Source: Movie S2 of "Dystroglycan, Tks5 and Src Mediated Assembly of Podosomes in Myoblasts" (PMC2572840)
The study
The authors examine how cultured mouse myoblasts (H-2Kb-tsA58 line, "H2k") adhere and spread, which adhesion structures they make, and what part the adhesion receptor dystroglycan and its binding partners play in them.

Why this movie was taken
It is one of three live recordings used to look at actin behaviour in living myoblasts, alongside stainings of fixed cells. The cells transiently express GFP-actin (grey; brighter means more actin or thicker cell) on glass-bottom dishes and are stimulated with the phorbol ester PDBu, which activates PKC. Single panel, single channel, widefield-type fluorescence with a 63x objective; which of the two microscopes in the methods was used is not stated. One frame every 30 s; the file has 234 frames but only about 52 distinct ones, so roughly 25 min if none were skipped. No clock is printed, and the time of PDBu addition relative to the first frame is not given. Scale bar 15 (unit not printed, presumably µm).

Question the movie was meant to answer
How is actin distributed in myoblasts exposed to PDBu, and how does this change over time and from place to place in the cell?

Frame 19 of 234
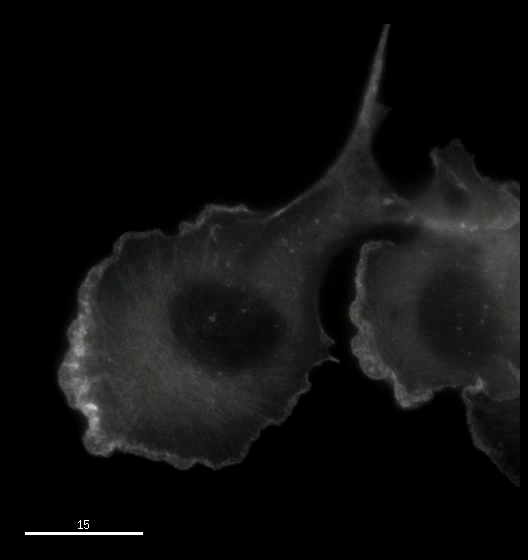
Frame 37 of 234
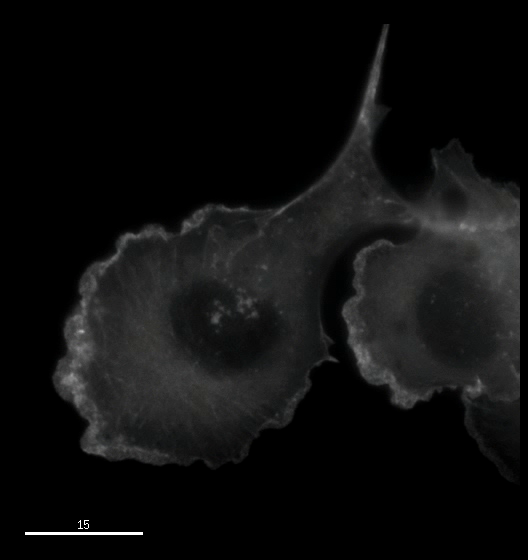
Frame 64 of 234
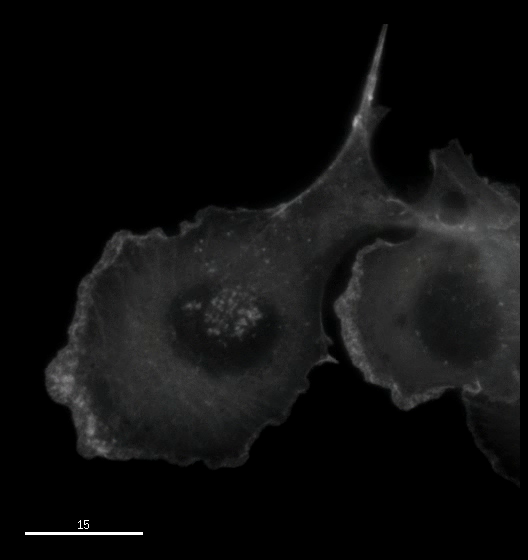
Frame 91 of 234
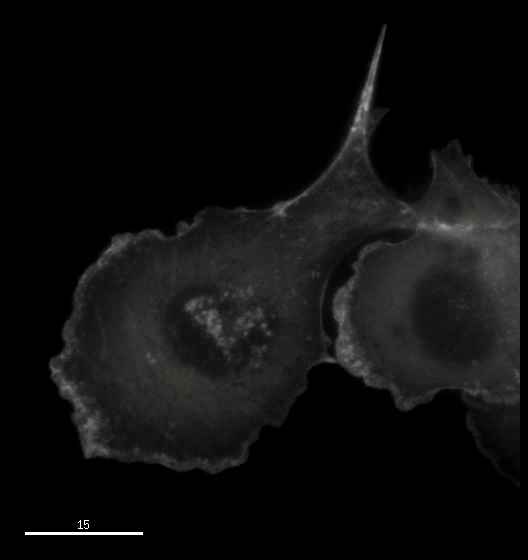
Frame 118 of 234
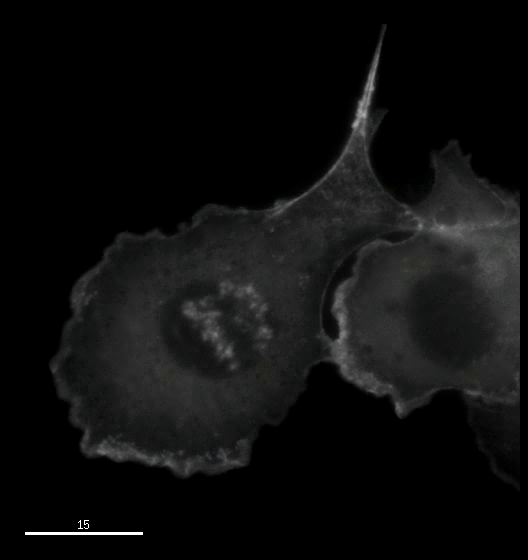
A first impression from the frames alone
A podosome-like actin array assembles mostly under or over the nucleus and runs a full life cycle in about 11 min. Seen: a few faint puncta at frame 19 multiply into a field (37-79), the field opens into a ring-like array (91-118), becomes a single arm (154) and fades to a beaded strip (229). Established: podosomes are often found near cell edges, and phorbol esters can induce them in smooth muscle cells. Inference: the nuclear region permits dense local actin nucleation here, perhaps by pressing on the ventral membrane, by excluding competing filament bundles, or through local membrane or adhesion composition. Neither the depth nor the link to PDBu is shown.

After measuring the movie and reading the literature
Short-lived actin dots appear under the nucleus
In one muscle precursor cell given a PKC-activating drug, a patch of actin dots builds up within the nuclear outline, spreads, narrows to a strip and nearly fades in about 12 minutes; the paper's own legend already reports transient dots beneath the nucleus, and of its three movies only this one has most dots there throughout.

Podosomes are short-lived adhesions with an actin core, and phorbol esters induce them in several cell types. The first reader saw an array of actin dots rise and fall within the nuclear outline and suggested that the nucleus permits actin nucleation there. That cause is untested: no movie has a podosome marker, a z-stack, pre-drug frames or a displaced nucleus.

The sequence is real in this one cell. The file contains 26 distinct images, 12.5 min at the stated interval. Dots within the nuclear outline rise from 3 to 41 in 4.5 min and fall to 5, while the ring of cytoplasm around it never has more than 15. Dots pasted into cytoplasm are recovered at 81-115%, so the dark background is not the reason. The array spreads from the upper right, opens into a V and ends as a fading strip; sites stay on for a median of 2 min, but about 41% come on more than once. It has not vanished at the end. Part of the late coarsening is blur. Times depend on the legend: S1's printed clock runs at about half the interval its legend gives.

The dots are sharp when the nuclear outline is soft and the reverse (Spearman -0.91), and early on they are in focus with fine cytoplasmic fibres. This argues against actin inside the nucleus and fits the ventral membrane. However, cell-margin sharpness ran opposite to the dots (rho -0.51), so ventral depth is inferred. Fixed PDBu-treated cells in the paper carry cortactin, Tks5 and dystroglycan at similar dots, mostly near the edge.

A central array appears in 3 of 3 movies, but most dots lie inside the nuclear outline throughout in only 1 of 3. In S1 none do, in 12 of 12 images. In S3 a first burst is mostly outside the nuclear rim and a second mostly inside, with an uncertain outline. In S2 itself, randomly placed copies of the cluster match its overlap in 1.5-15% of trials, below 5% in 2 of 8 images. A nuclear preference is therefore not established.

The source legend already describes dense but transient podosomes at the periphery or more centrally beneath the nucleus. Over 80% of melanoma invadopodia were mapped under or beside the nucleus, with cores that indent it, and collective podosome dynamics are known in dendritic cells. What is left as new is a measured sequence in one cell. A test would score array position against the nucleus in many cells, by TIRF, with a podosome marker and pre-drug recording.

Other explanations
1. Nucleus-guided nucleation, about 12%. For: 83-100% of the main cluster inside the outline in S2, and the second S3 burst 86-100% inside. Against: 0 inside in 12 of 12 S1 images, first S3 burst mostly outside, chance test below 0.05 in only 2 of 8 images. 
2. Dorsal dots above the nucleus, about 15%. For: no z data; margin sharpness runs opposite to the puncta. Against: in focus with the fibres early; the authors' legend says beneath. 
3. Actin inside the nucleus, about 3%. For: dots mostly within the outline. Against: opposite focus behaviour, dots crossing the outline, similar arrays outside the nucleus in S1. 
4. Visibility artefact of the dark nucleus, under 5%. Against: spike-in recovery 81-115%. 
5. Defocus and bleaching shape the late phase: partly true. For: blur in images 12-21, cytoplasm dims by about a third. Against: the rise is in focus, and the puncta fall by 88%.

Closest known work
Nearest: PMC2572840 (opened), the source; its legend states the same result. Left as new: only the measured sequence, counts and nuclear overlap in one cell.
PMC4377574 (opened): over 80% of melanoma invadopodia lie under or next to the nucleus, their cores indent it, and some disassemble when the nucleus moves. Same: actin cores beneath the nucleus, with a possible mechanism. Differs: cancer-cell invadopodia, no PDBu, no transient array in myoblasts.
PMC10202956 (opened): wave-like collective podosome dynamics in dendritic cells, patterns of about 3 um lasting about 5 min. Same: group dynamics. Differs: cell type, oscillation within clusters, no link to the nucleus in the passages read.
PMC5765046 (opened): podosome rosettes with nucleation, maintenance and disassembly; median lifespan 204 min. Differs: Src-transformed fibroblasts, far longer.
PMC7140849 (opened): model of expanding basal actin rings and podosomes.
PMC4364673 (opened for nuclear terms only, no match).

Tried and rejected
Dark-region segmentation of the nucleus leaked; replaced by an ellipse fit. A first random-placement test used a mask that took in cytoplasm (129 um2) and gave P 0.054-0.857; replaced by clustered puncta, P 0.015-0.15. Margin sharpness as a ventral focus reference went against the ventral reading (rho -0.51). The 'ever on' map overstates coverage at the nuclear rim. Whole-cell registration reached 16 px and includes shape change, so the maps were aligned to the nucleus. An earlier draft said the pasted puncta were all recovered; net of native dots it is 81-115%. Literature searches for podosomes beneath the nucleus in myoblasts returned only the source paper as a direct match.

